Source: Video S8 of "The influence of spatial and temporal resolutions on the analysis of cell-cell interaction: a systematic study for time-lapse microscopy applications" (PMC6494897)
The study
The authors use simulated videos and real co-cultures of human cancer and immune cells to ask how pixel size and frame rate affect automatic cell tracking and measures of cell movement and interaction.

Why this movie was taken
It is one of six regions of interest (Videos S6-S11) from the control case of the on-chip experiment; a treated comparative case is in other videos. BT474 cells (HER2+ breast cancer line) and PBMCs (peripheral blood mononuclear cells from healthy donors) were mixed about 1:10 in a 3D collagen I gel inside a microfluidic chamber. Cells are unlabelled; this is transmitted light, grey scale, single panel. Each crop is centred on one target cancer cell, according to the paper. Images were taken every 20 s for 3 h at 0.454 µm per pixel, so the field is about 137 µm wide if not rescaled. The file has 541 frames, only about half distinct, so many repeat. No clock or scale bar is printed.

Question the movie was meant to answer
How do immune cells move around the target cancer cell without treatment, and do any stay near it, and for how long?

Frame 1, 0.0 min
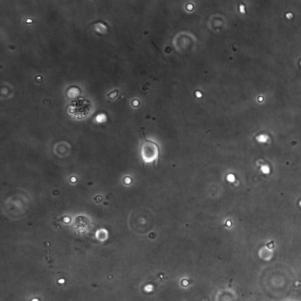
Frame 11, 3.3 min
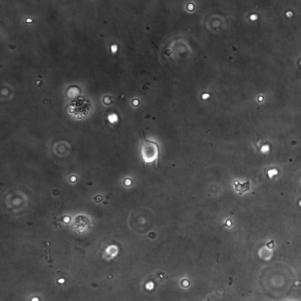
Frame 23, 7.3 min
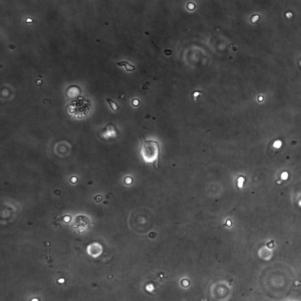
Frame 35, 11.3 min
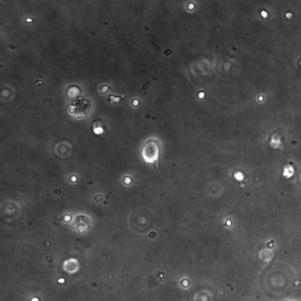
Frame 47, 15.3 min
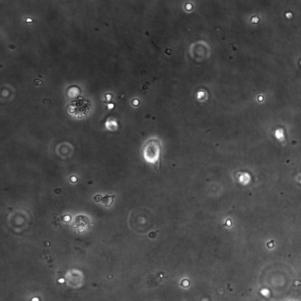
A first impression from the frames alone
Untouched target repeatedly drops anchors and makes new ones at new sites, with small recoils. Seen: with no clear immune contact, the target loses its upper-left threads by about 10 min, its lower thread by 36.7 min, its upper corner after 68 min, its lower-right corner by 90.7 min and its right-hand lower thread at 177.7 min. New corners or threads appear in between at other positions. The notes measured 1-2 µm shifts (if unscaled) away from the lost anchor at several of these losses. Inference: this non-migrating tumour cell probably turns over its holds within tens of minutes under steady cortical tension. Each release would then be a natural cut experiment, with recoil size and speed giving relative tension in unlabelled footage.

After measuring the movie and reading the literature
Tumour cell shifts away from lost holds
In one movie, a breast cancer cell in collagen kept making and losing thin holds, and at all five losses checked its body moved about 0.4-1 µm away from the lost hold; two other cells filmed the same way did not show this shift.

First, what speaks against a general claim. The shift away from a lost hold was seen at 5 of 5 losses in one cell, but at only 1 of 4 in the targets of S7 and S9, where it was slow; the other three moved slightly the other way. Loss times were read by eye, not blind. Nothing here tests contraction, tension or adhesion.

Within S8 the observation stands. The central tumour cell wanders only within about 8 by 14 pixels in three hours, yet threads and corners form, last tens of minutes and vanish, and new ones appear elsewhere. All five losses are visible in close-ups. The last is a snap within one frame; the upper-left threads and two corners fade or shrink over minutes.

A circle fit to the bright rim gives shifts of 0.9-2.2 pixels away from the lost hold, with cosines of at least 0.96; none of 5,000 time-shifted controls matched the mean. The upper-left loss is the weakest, with speed only in the top 13%. Matching just the half of the cell opposite the hold gives 0.45-2.55 pixels away. Static specks show no comparable steps at the first four losses. One cruder edge measure was noisy and disagreed at the last loss.

The order of events is mixed. At the lower thread and top corner the body moved 1.7 and 0.6 pixels well before visible loss. At the lower-right corner, body and corner move together, and at the last thread most of the movement comes at or after the snap. So two of five may resemble a release, two begin as a pull, and one is gradual. At 20 s per frame a recoil speed cannot be measured, so the proposed "natural cut" reading of tension is not supported.

Among five other movies opened, two targets, S7 and S9, also make and lose holds; the granular target in S10 does not.

The source paper masks out the target and studies immune tracks. The biology is familiar: adhesions in 3D collagen retract when contraction exceeds their strength, trailing adhesion failure moves fibroblasts suddenly, and fibroblasts extend and retract processes on the spot.

My inference, about 70% likely, is ordinary contractile protrusion and retraction. This is a well-seen single-cell example of a known kind. Deciding the cause would need adhesion and collagen imaging at about one second per frame, with myosin inhibition.

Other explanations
1) Elastic recoil after release under steady tension (the first reader): fits LR2 and possibly UL, 2 of 5. LOW and TOP move well before visible loss; LR is gradual. About 15% as the main cause; 20 s frames cannot resolve a recoil speed.
2) Signalled retraction by local Rho/myosin activity without tension-driven failure: fits the gradual losses (UL, TOP, LR) and S7; not separable here from the best explanation without labels.
3) Stage drift or focus change: specks show no matching steps at the first four losses and the shifts point in different directions; at LR2 the speck reference was disturbed. Under 3%.
4) Fit bias from a vanishing bright corner: the opposite half alone also moves; under 10%, as the edge measure was noisy and disagreed at LR2.
5) Collagen fibres passing through focus: threads are continuous with the cell outline and retract with it; under 5%.
6) Immune contact: none seen touching at the five losses in the close-ups; cells out of focus above or below cannot be excluded.

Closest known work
Nearest: PMC6414652 (passages opened). Fibroblasts stretch fibre matrices, and 1 mg/ml collagen; trailing adhesions fail, the matrix recoils and the cell moves suddenly; this needs contractility and adhesion. Same: loss of a hold with body motion away. Different: other cell type, larger jumps, labelled matrix.
PMC4643399 (passages opened): adhesions in 3D collagen retract when contraction exceeds what they can hold; lifetimes from 60-120 s to over 1,500 s. Same kind of turnover; labelled fibroblasts.
PMC2764386 (passages opened): fibroblasts extend and retract protrusions on the spot in collagen.
PMC6863396 (passages opened): RhoA-driven rear retraction of fast cells in 3D matrix; bears on rival 2.
PMC8516896 (abstract only): shape fluctuations of MDA-MB-231 in collagen.
Left as new: only the same kind of event in one unlabelled BT474 target. Two searches naming BT474 found no such report.

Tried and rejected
Mask centroid (jumps with threshold). Fixed-box thread darkness as a blind loss clock (contaminated by body edges and passing cells). Opposite-edge half-maximum (noisy; disagrees at LR2). Matrix recoil from one dark speck 23-27 px away: under 0.3 px at the first four losses, unusable at LR2. My own earlier statement that motion precedes loss in four of five was narrowed to two clear cases (LOW, TOP) after weighing checks. The shift did not replicate in S7 and S9. The S7 speed peak near 122 min was dropped because an immune cell overlies the target.

